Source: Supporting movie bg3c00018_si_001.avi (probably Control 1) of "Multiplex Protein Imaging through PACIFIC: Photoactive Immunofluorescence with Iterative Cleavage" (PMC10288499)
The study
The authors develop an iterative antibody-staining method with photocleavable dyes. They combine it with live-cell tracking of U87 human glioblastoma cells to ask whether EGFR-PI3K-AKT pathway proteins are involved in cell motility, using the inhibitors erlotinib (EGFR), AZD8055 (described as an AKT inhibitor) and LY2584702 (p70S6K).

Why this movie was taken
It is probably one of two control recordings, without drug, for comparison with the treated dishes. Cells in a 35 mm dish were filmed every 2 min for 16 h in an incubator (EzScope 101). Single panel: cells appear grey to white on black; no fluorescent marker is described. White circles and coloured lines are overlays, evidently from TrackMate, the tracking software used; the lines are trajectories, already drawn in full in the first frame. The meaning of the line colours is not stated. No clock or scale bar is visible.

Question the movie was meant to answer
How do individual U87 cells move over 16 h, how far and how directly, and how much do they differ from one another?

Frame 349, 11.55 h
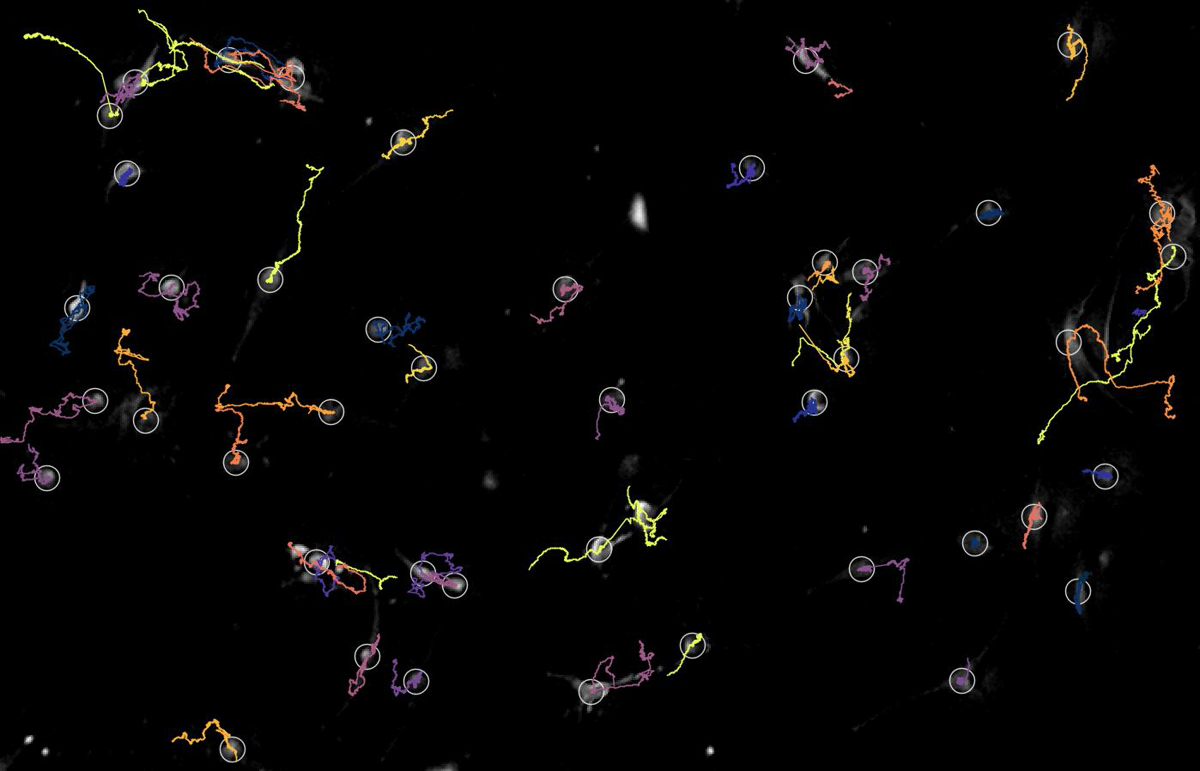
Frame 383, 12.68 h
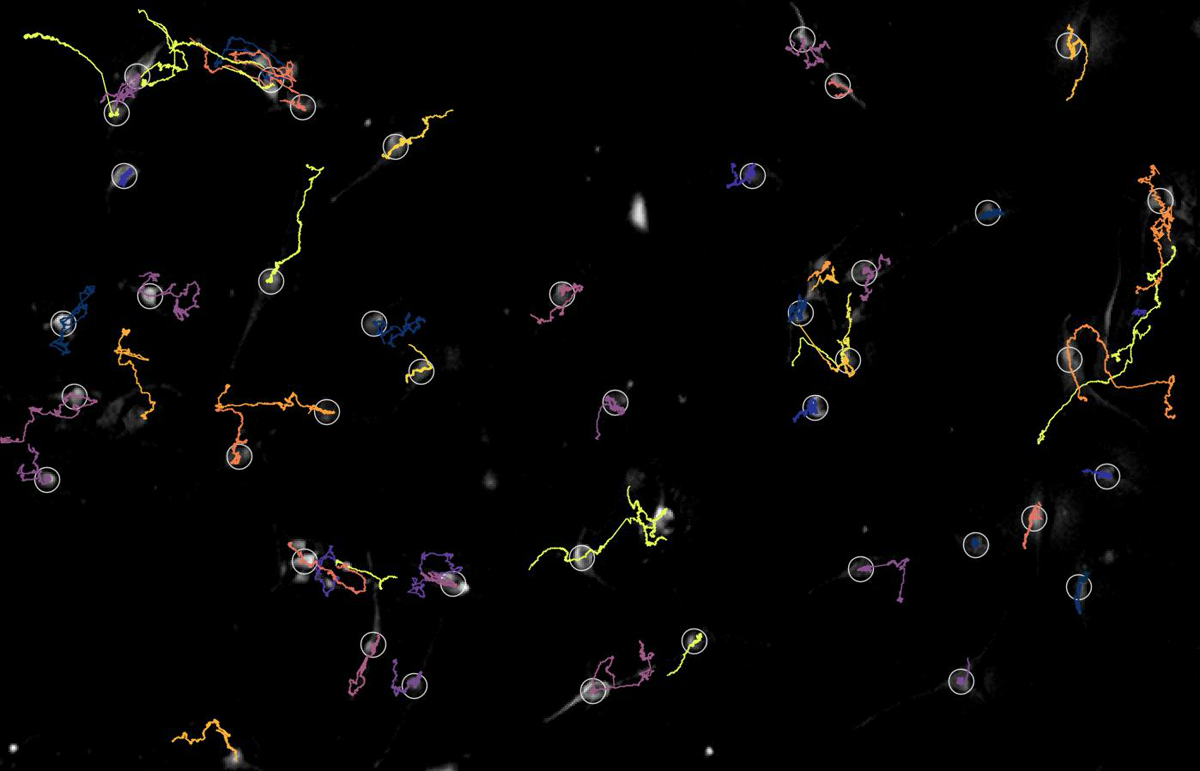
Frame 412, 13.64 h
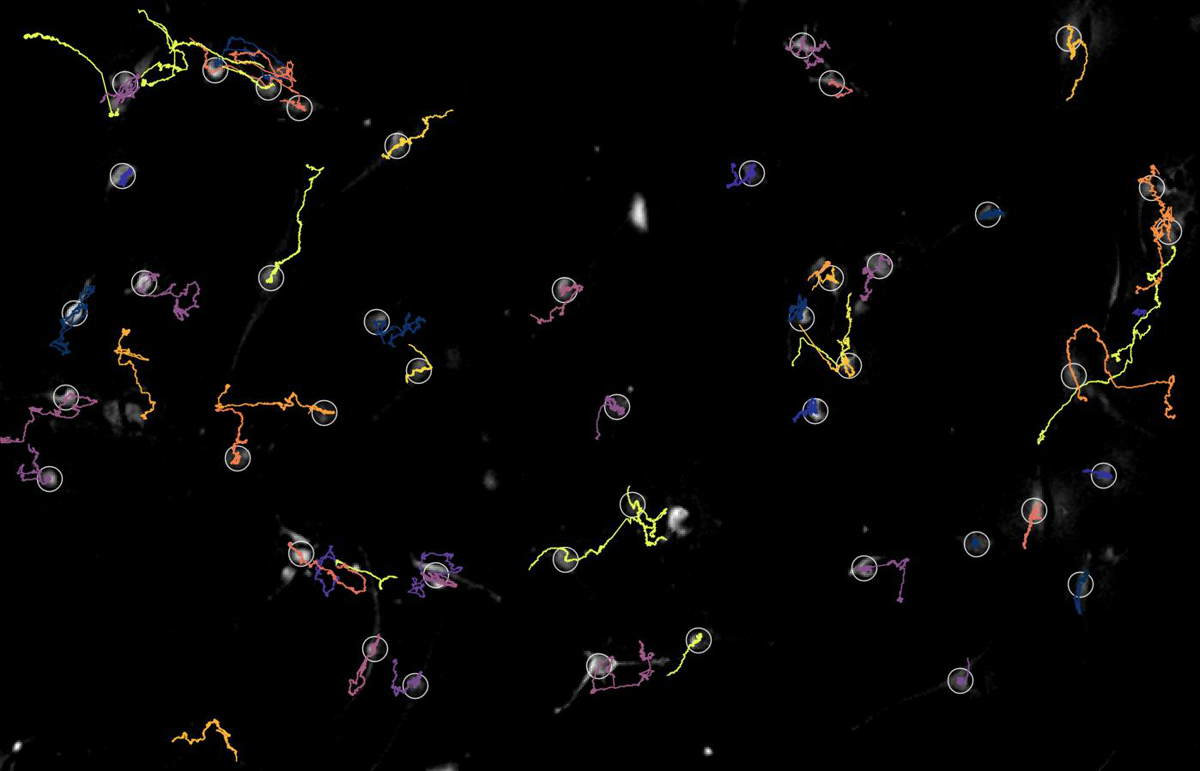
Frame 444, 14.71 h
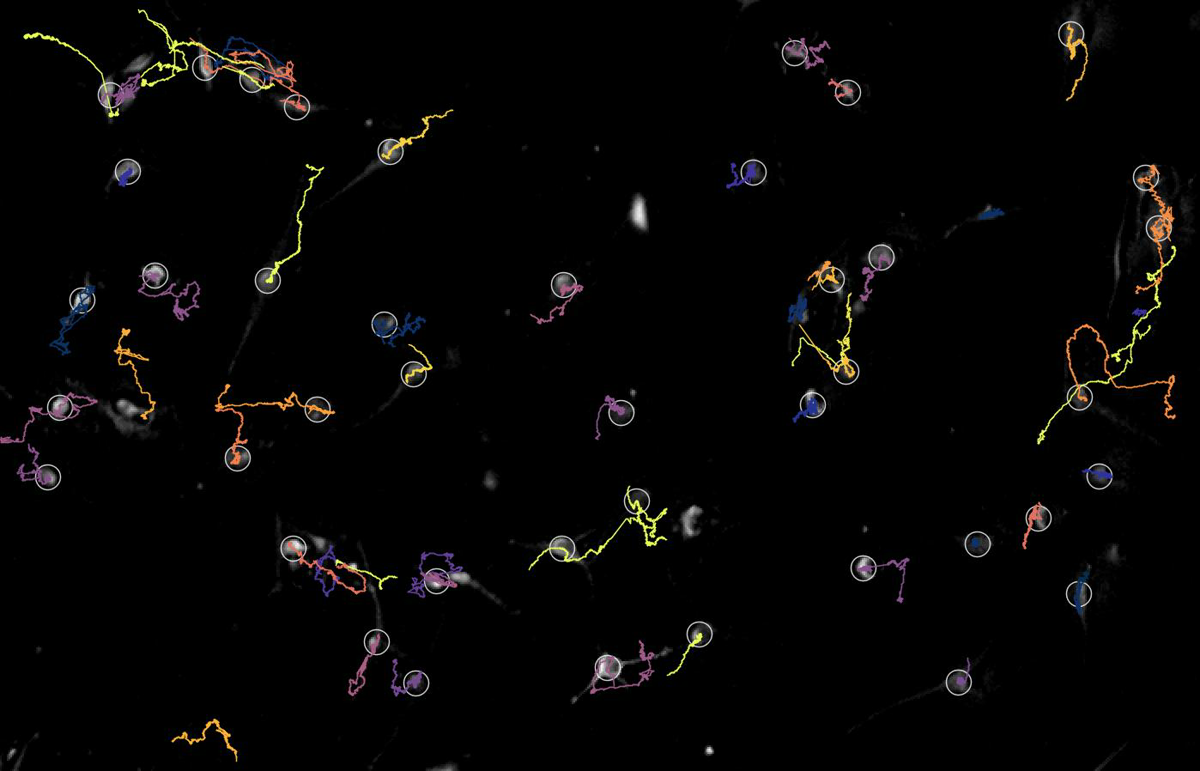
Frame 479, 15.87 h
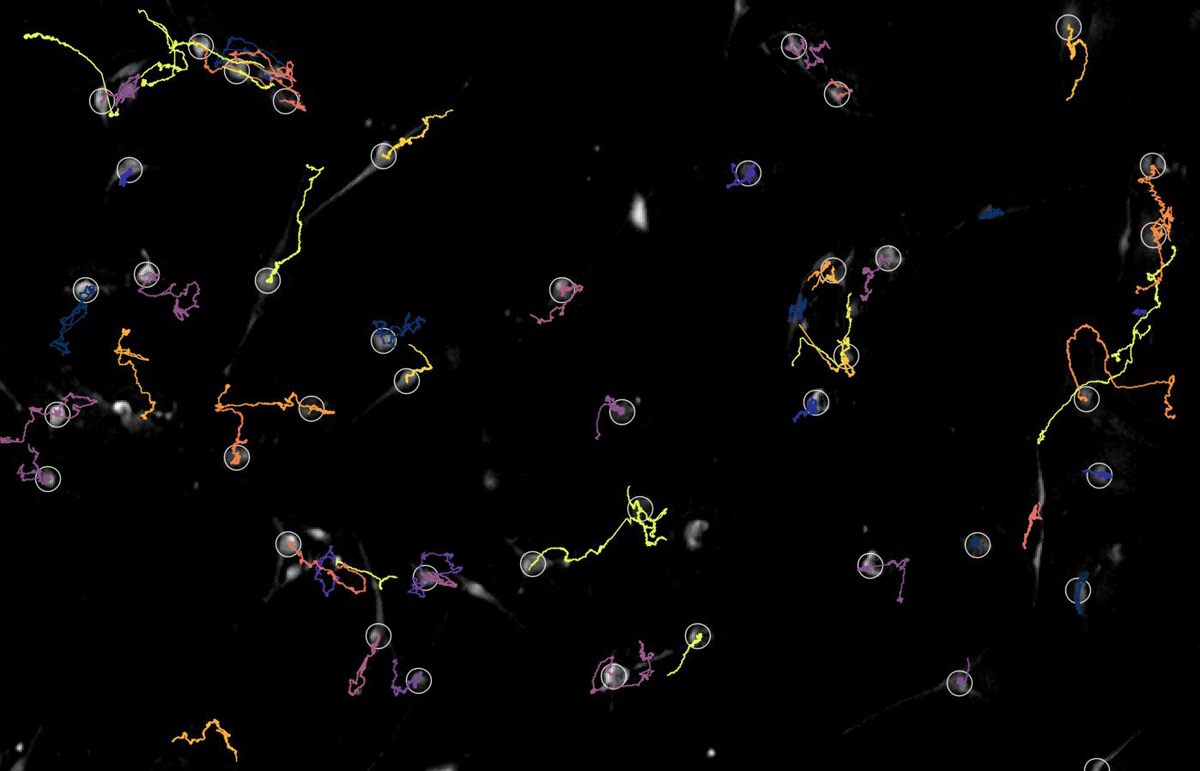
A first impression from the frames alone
A cell moves steadily toward a neighbouring group along a thin straight process that spans the gap. Seen in frames: from about 11.4 h a thin straight process runs between this cell and the lower-left group a few body widths above it. Over the next 4-5 h the cell creeps toward the group by roughly one body width, with little sideways wandering and without rounding. This contrasts with the many cells here that grow a process and then withdraw it without moving. Inference: the process is anchored at its far end, on the dish or on the group, so contraction draws the body in. It could be a tether to another cell. The notes do not describe this cell's late approach.

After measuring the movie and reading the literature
Cell follows its own arm past neighbours
One brain-tumour cell creeps about one body width along a long thin arm, but the tip of the arm moves on past the neighbouring cells while those it seemed to be joining move away, so the arm looks like the cell's own front process and not a rope reeling it in to the group.

What cannot be tested comes first. The film has no membrane label, adhesion marker or perturbation, so process ownership and the pulling force are untested. Everything below concerns one cell.

That cell carries a thin straight process and its body moves along it. From frame 345 to 483 the body gains 25 px, about one tracking-circle diameter, with 1.2 px scatter across the axis; its right neighbour shifts 1.4 px. Large fixed debris stays within 0.2 px.

Three details of the first reading fail. The process starts at about frame 170-178, not at 11.4 h. The advance is interrupted: 14 px forward, back to 8.5 px, then forward again. And the tracked upper-left cell recedes, its distance rising from 108 to 127 px, with gaps in its track. The right-hand pair was not measured.

The proposed mechanism was hauling on a process fixed at its far end. With a fixed tip, the length should fall at about the body's speed, 3.9 px/h. Over clear frames from 376 it changes by +2.2 to -0.6 px/h across five thresholds. There is therefore no shortening in step, and the tip is seen beyond the upper-left group's old position. Lengthening is not secure: it appears at low thresholds and disappears at high ones. Tip and body share a trend, but detrended correlation is only 0.27. An earlier tracker suggested shortening; it had stopped at an overlay line.

Leading-process migration by a bipolar cell is the plain account. Against a firmer statement, a bright spot on the process stays near one place while the body closes on it from about 64 to 50 px. The spot's identity is unknown, but anchorage part-way along stays possible.

In two of three other movies, three cells picked by eye also move behind a front process; the third movie is unclear. None repeats the focal detail throughout. In two the process shortens, and in one it extends first and then shortens. Dish anchorage may thus matter in those cells. No frequency was counted; in the main movie some cells with long processes barely move.

The source paper reports trajectories and confinement ratios only. U87 cells confined to a bipolar shape, with protruding and retracting ends and actomyosin-driven movement, are published (PMC3972233). Nothing is left as new beyond one unpatterned example. The correction is useful: this process does not behave as a shortening tether to the group.

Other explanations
1. Far-end anchorage on the group with shortening. For: body moves along the process axis. Against: tip passes the group's old position, no shortening in step, the tracked group cell recedes. 3%.
2. Anchorage part-way along, on the dish or on a crossing process, with the body pulled to that point while the tip goes on. For: with the overlay masked, the brightest spot wanders between rows 581 and 600 and has little net drift (593 to 585) while the body goes from 656.5 to 635, so their gap falls from about 64 to 50 px; neighbours' processes cross near y~600. Against: the spot may be cargo, debris or an overlay edge, and its identity between frames was not established. This is also compatible with leading-process migration. 13%.
3. Process of another cell. For: crossing processes. Against: it grows from this body and thickens toward it. No membrane label. 3%.
4. Drift, focus or overlay artefact of the body movement. Against: a check debris, a check neighbour. 1%.

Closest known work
Nearest: PMC3972233 (opened, selected passages). U87 glioma cells made bipolar on fibronectin stripes show protrusion-retraction cycles at both ends; coupled nuclear and cell movement is driven by actomyosin. Same: cell line, bipolar shape, body movement with reversals. Differs: imposed stripes, oscillation, drug tests. Left as new: nothing beyond one unpatterned example.
PMC12916726 (opened, selected passages): glioblastoma cells migrate along tumour microtubes linking neurospheres. Same: movement along a thin process. Differs: patient-derived spheres; microtubes used as bridges.
PMC11790904 (opening of abstract only, a check, not opened): neurons extend a leading process, then move the soma.

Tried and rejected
First tip tracker gave the opposite answer: tip/body r = 0.04 and length falling from 91 to 65 px. Rejected because it stopped at the yellow overlay line while frames show the process above it.
Scan starting above the line: used, but its start row limits early tips, and high thresholds lose the faint end.
Bead tracking in a check gave a constant row 586-587; rejected as an overlay line in the window (a check map). The masked repeat is reported as weak evidence for rival 2.
Automatic circle tracking failed for both 005 cells and worked for the 004 cell; 005 positions are read by eye from a check.
The saturated kymograph was not used. Lag analysis showed no clear leader.
My first version said about two body widths in one sentence, and that the arm lengthens and the other movies show the same behaviour; these were corrected.

